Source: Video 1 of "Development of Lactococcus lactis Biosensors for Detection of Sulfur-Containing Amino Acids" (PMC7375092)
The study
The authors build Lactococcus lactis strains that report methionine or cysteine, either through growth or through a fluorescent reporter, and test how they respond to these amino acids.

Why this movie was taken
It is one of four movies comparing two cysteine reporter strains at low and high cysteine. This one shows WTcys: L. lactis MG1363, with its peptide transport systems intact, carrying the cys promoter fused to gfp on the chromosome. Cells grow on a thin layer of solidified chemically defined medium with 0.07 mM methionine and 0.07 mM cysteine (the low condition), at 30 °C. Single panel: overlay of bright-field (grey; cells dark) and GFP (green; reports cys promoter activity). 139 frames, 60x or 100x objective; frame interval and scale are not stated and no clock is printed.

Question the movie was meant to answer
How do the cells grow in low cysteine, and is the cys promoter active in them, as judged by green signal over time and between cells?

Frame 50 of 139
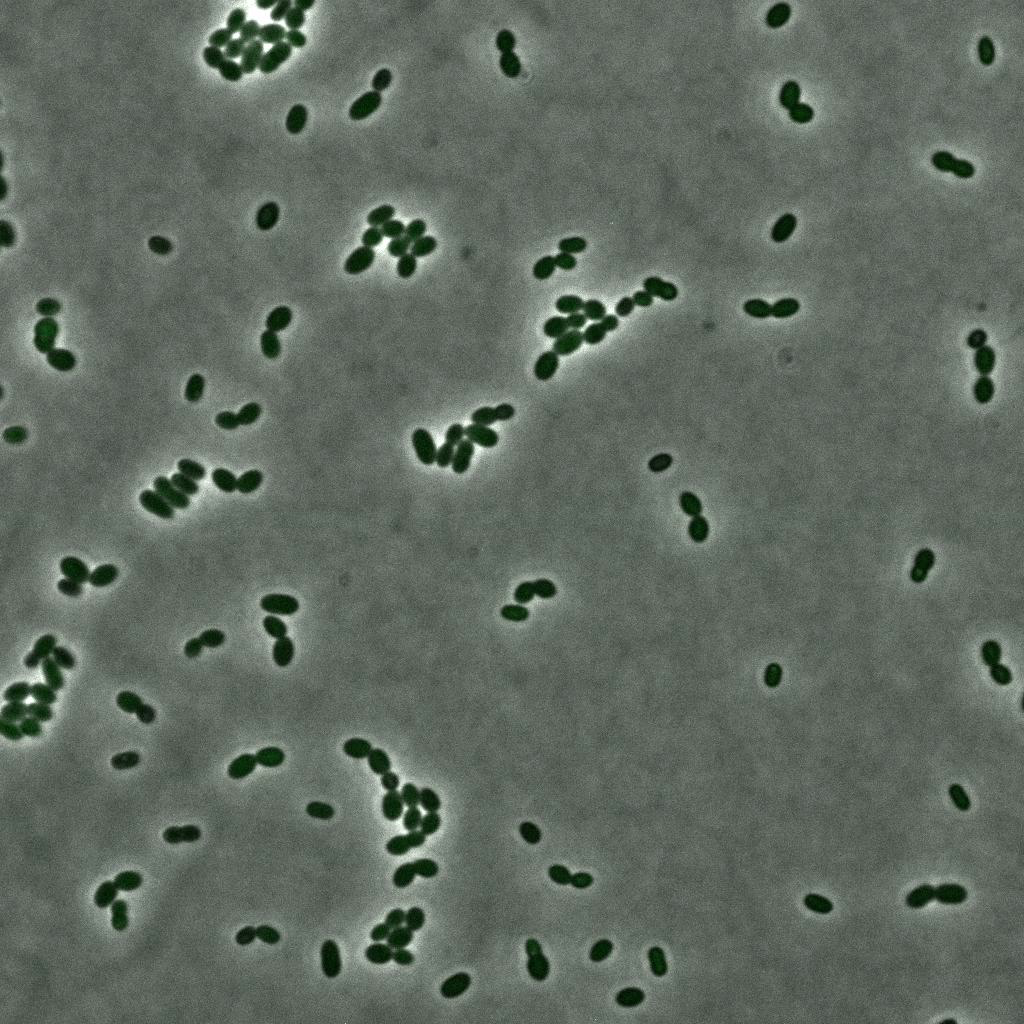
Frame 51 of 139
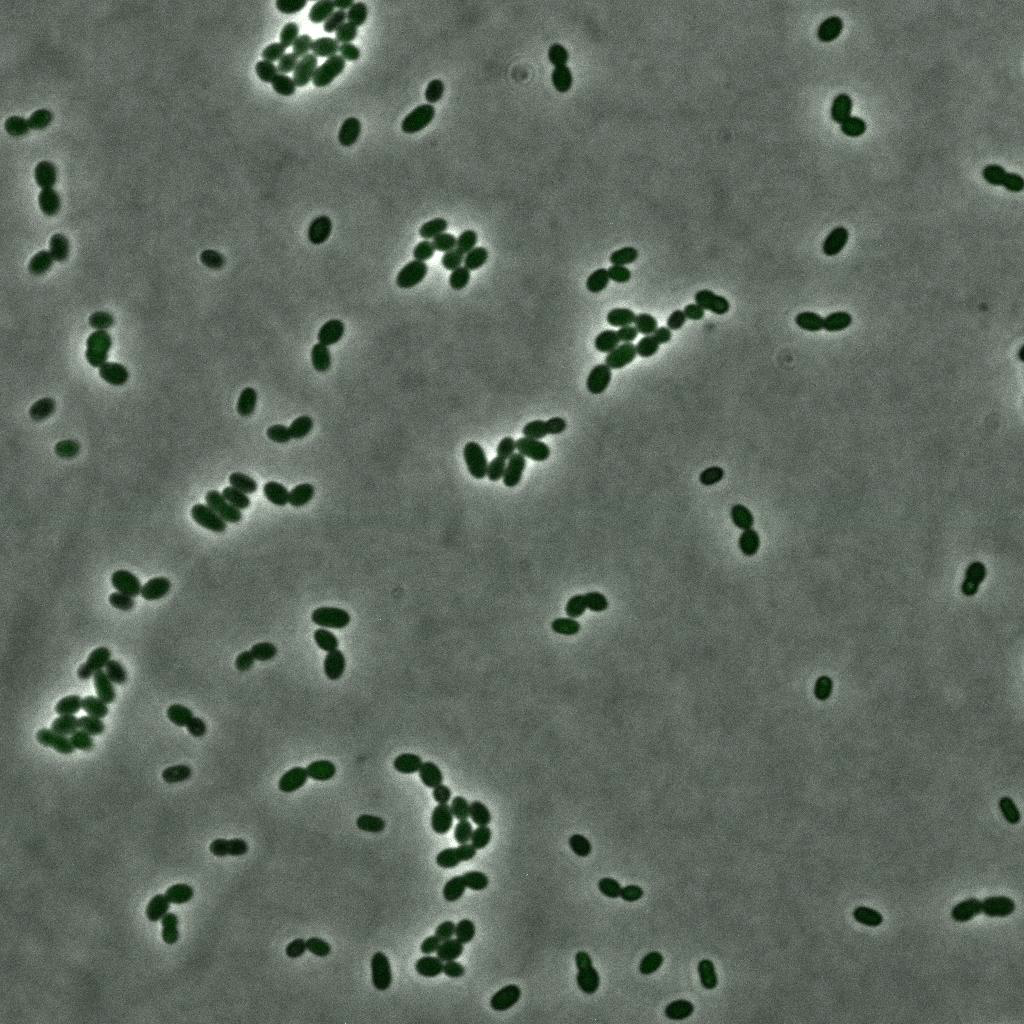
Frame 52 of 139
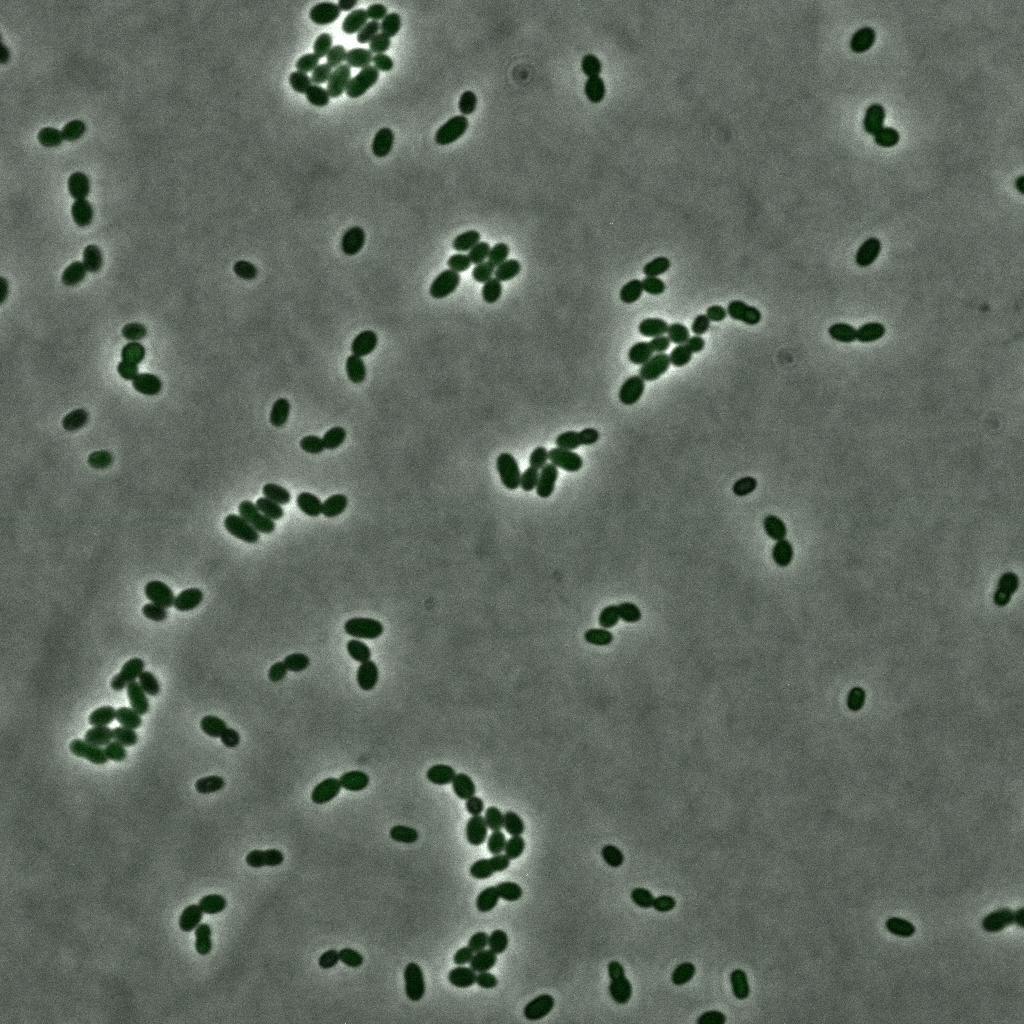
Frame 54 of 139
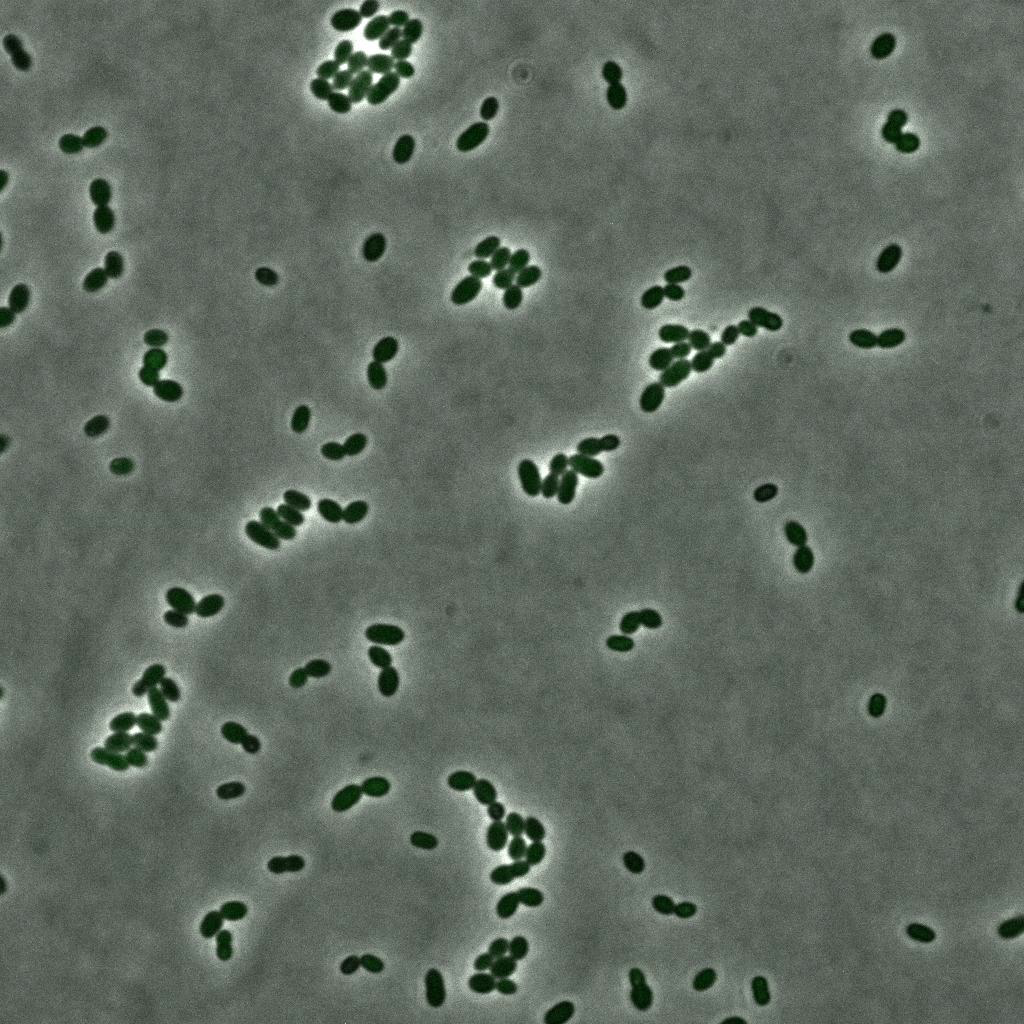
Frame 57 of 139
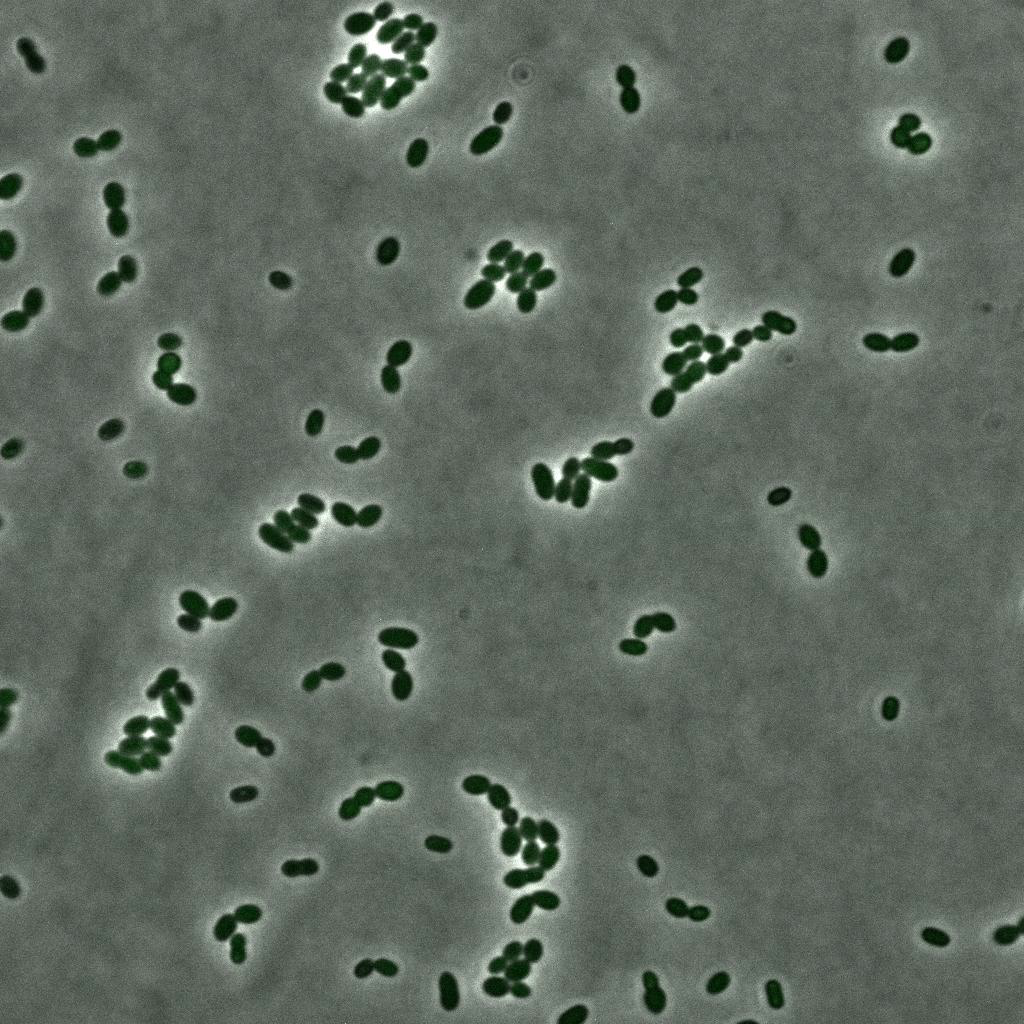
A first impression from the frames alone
Two sisters of one pair take opposite fates: one founds a colony, the other never divides and becomes the brightest GFP cell. The sampled close-ups let both members of this pair be followed. The longer member resolves into two by frame 57, and its descendants form a packed colony of about twenty cells by frames 79-83. The other member stays attached at the colony's edge as a single ovoid with no visible completed division. Its GFP rises while its sister's line multiplies, reaches about twice the colony's signal per area at frame 95, then fades with the rest. It already looks slightly greener than its sister around frames 50-56, so the difference may precede the growth burst. Shared parentage, age and medium make differences in the pad or preculture poor explanations. Loss of dilution alone could raise the relative signal, but GFP per area also rises within this cell, so synthesis or folding continued (inference). It may be an intact, transcriptionally active cell blocked in division or growth, with higher cys promoter activity, rather than a dormant or dead cell.

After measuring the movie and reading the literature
One non-dividing cell brightens beside its multiplying partner
In one pair of touching bacteria, one cell multiplied into a colony while the other never visibly divided, roughly doubled its green signal and ended about twice as bright as the colony; slow continued production without dilution by growth is the simplest, but untested, explanation.

Untested first: no stain, second reporter or GFP-free control exists, so cause is inferred, and this is one cell in one of 17 tracked doublets.

The event itself is real. A touching doublet enters the field by frame 8, and both members can be followed without a gap. From about frame 56 the left cell divides repeatedly, its line's area doubling about every 8 frames, and founds the packed colony. The right cell shows no completed constriction to frame 139. That they are sisters is inferred.

The right cell's total green signal about doubles, from 6,000 near frame 30 to 11,670 at frame 89, while its area varies by 15-20%. Frame 95 lacks bright-field here, giving a clean GFP view: 31.4 against a colony mean of 15.2. It is the brightest cell by peak but second of 258 by mean. Both then fade at nearly the same rate, as bleaching or quenching would give. A difference before the burst is within quantisation.

Does brightness mean a more active cys promoter? Probably not. A growing line must make signal just to hold its concentration. Hand integration of a check for frames 58-80 gives about 1.5 units per pixel per frame for the colony and 0.55-0.66 for the non-divider. The bright cell appears to be the slower producer that does not dilute. The estimate counts autofluorescence and assumes a constant fade rate; the scripted check did not run.

Nor is it simply dormant: 66 of 111 founders did not divide and their median signal fell from 12.6 to 8.7. But at least 13 of those 66 rose, two by a larger factor, so it is the top of a minority. Doublets with one divider and one non-divider number 4 of 17; in 3 of the 4 the non-divider is dimmer and started dimmer. A movie 4 doublet also shows a dark non-divider. So a bright arrested partner is not a rule.

The first reader missed that the signal becomes lopsided: the outer half reaches 1.6 times the inner from frame 76 on. A closed septum is possible; an inclusion or tilt remains open, and other cells show similar asymmetry. Two other brightened cells turn phase-pale, hinting at damage.

The paper treats WTcys as almost silent and analyses no lineages in what was read. Protein synthesis in non-growing lactococci is known, as is dilution. This is a new case of a known kind.

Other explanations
1. Higher cys promoter activity (first reader), about 0.12. For: highest signal peak. Against: inferred synthesis per area below the dividing line's; WTcys is hardly responsive. Not excluded, for example in the distal half alone.
2. Autofluorescence or a dying or swollen state, about 0.15. For: WTcys near zero in flow cytometry; no GFP-free control; two other brightened non-dividers in this movie turn partly phase-pale; the cell was somewhat swollen at frames 49-69 and then shrank. Against: its phase stays dark and it fades at about the colony's rate.
3. Tilt or stacking of the distal half as main cause, about 0.1. For: area shrinks about 12-14% between frames 69 and 81 just as asymmetry begins; upright cells look bright in movies 2 and 3. Against: area is flat from 81 to 106 while asymmetry grows; total signal rises; no pale ring.
4. Display rescaling, halo bleed or compression, about 0.03. Against: most non-dividers fall over the same frames; the GFP-only strip shows the cell bright.
5. Wrong lineage: excluded from frame 8 by continuous following; sisterhood itself is inferred from the doublet.

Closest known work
Nearest opened: PMC8719527 (passages read). Subpopulations of stationary L. cremoris MG1363 still make constitutive GFP, heterogeneously; GFP is also pH sensitive. Same: non-growing cells of this strain keep synthesising. Differs: flow cytometry of starved cultures, no lineages. Left as new: one arrested cell brightening beside a dividing partner, seen live, with a lopsided signal.
PMC7058034 (passages read): L. lactis Pmet-gfp has two heritable expression states; both proliferate and switches are rare. Differs: met promoter, no non-dividing bright partner.
PMC2377270 (abstract only): GFP dilution used to find non-dividing E. coli. Same principle; differs by pre-formed GFP and flow cytometry.
PMC3847955 and PMC6192656 (abstracts only): dilution and growth-expression theory.
PMC6614399 (abstract only): persister and non-culturable L. lactis after ampicillin; differs by drug.
No paper on a bright arrested sister in L. lactis appeared in five searches.

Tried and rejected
Area shrinkage as sole cause (total about doubles). Display scaling (non-divider median falls). Halo bleed (GFP-only strip). Non-division as sufficient cause (66 of 111 founders, median falls). Generality: 4 of 17 isolated doublets have one non-divider beside a divider; in 3 of these 4 the non-divider is the dimmer (4.1 vs 19.8, 7.6 vs 15.1, 3.9 vs 15.6) and was already dimmer at frame 55; only this pair has the brighter non-divider (33.4 vs 16.9). Bright cells in movies 2 and 3 as repeats. A check failed on memory; the last synthesis-rate script did not run, so that estimate is by hand from a check.

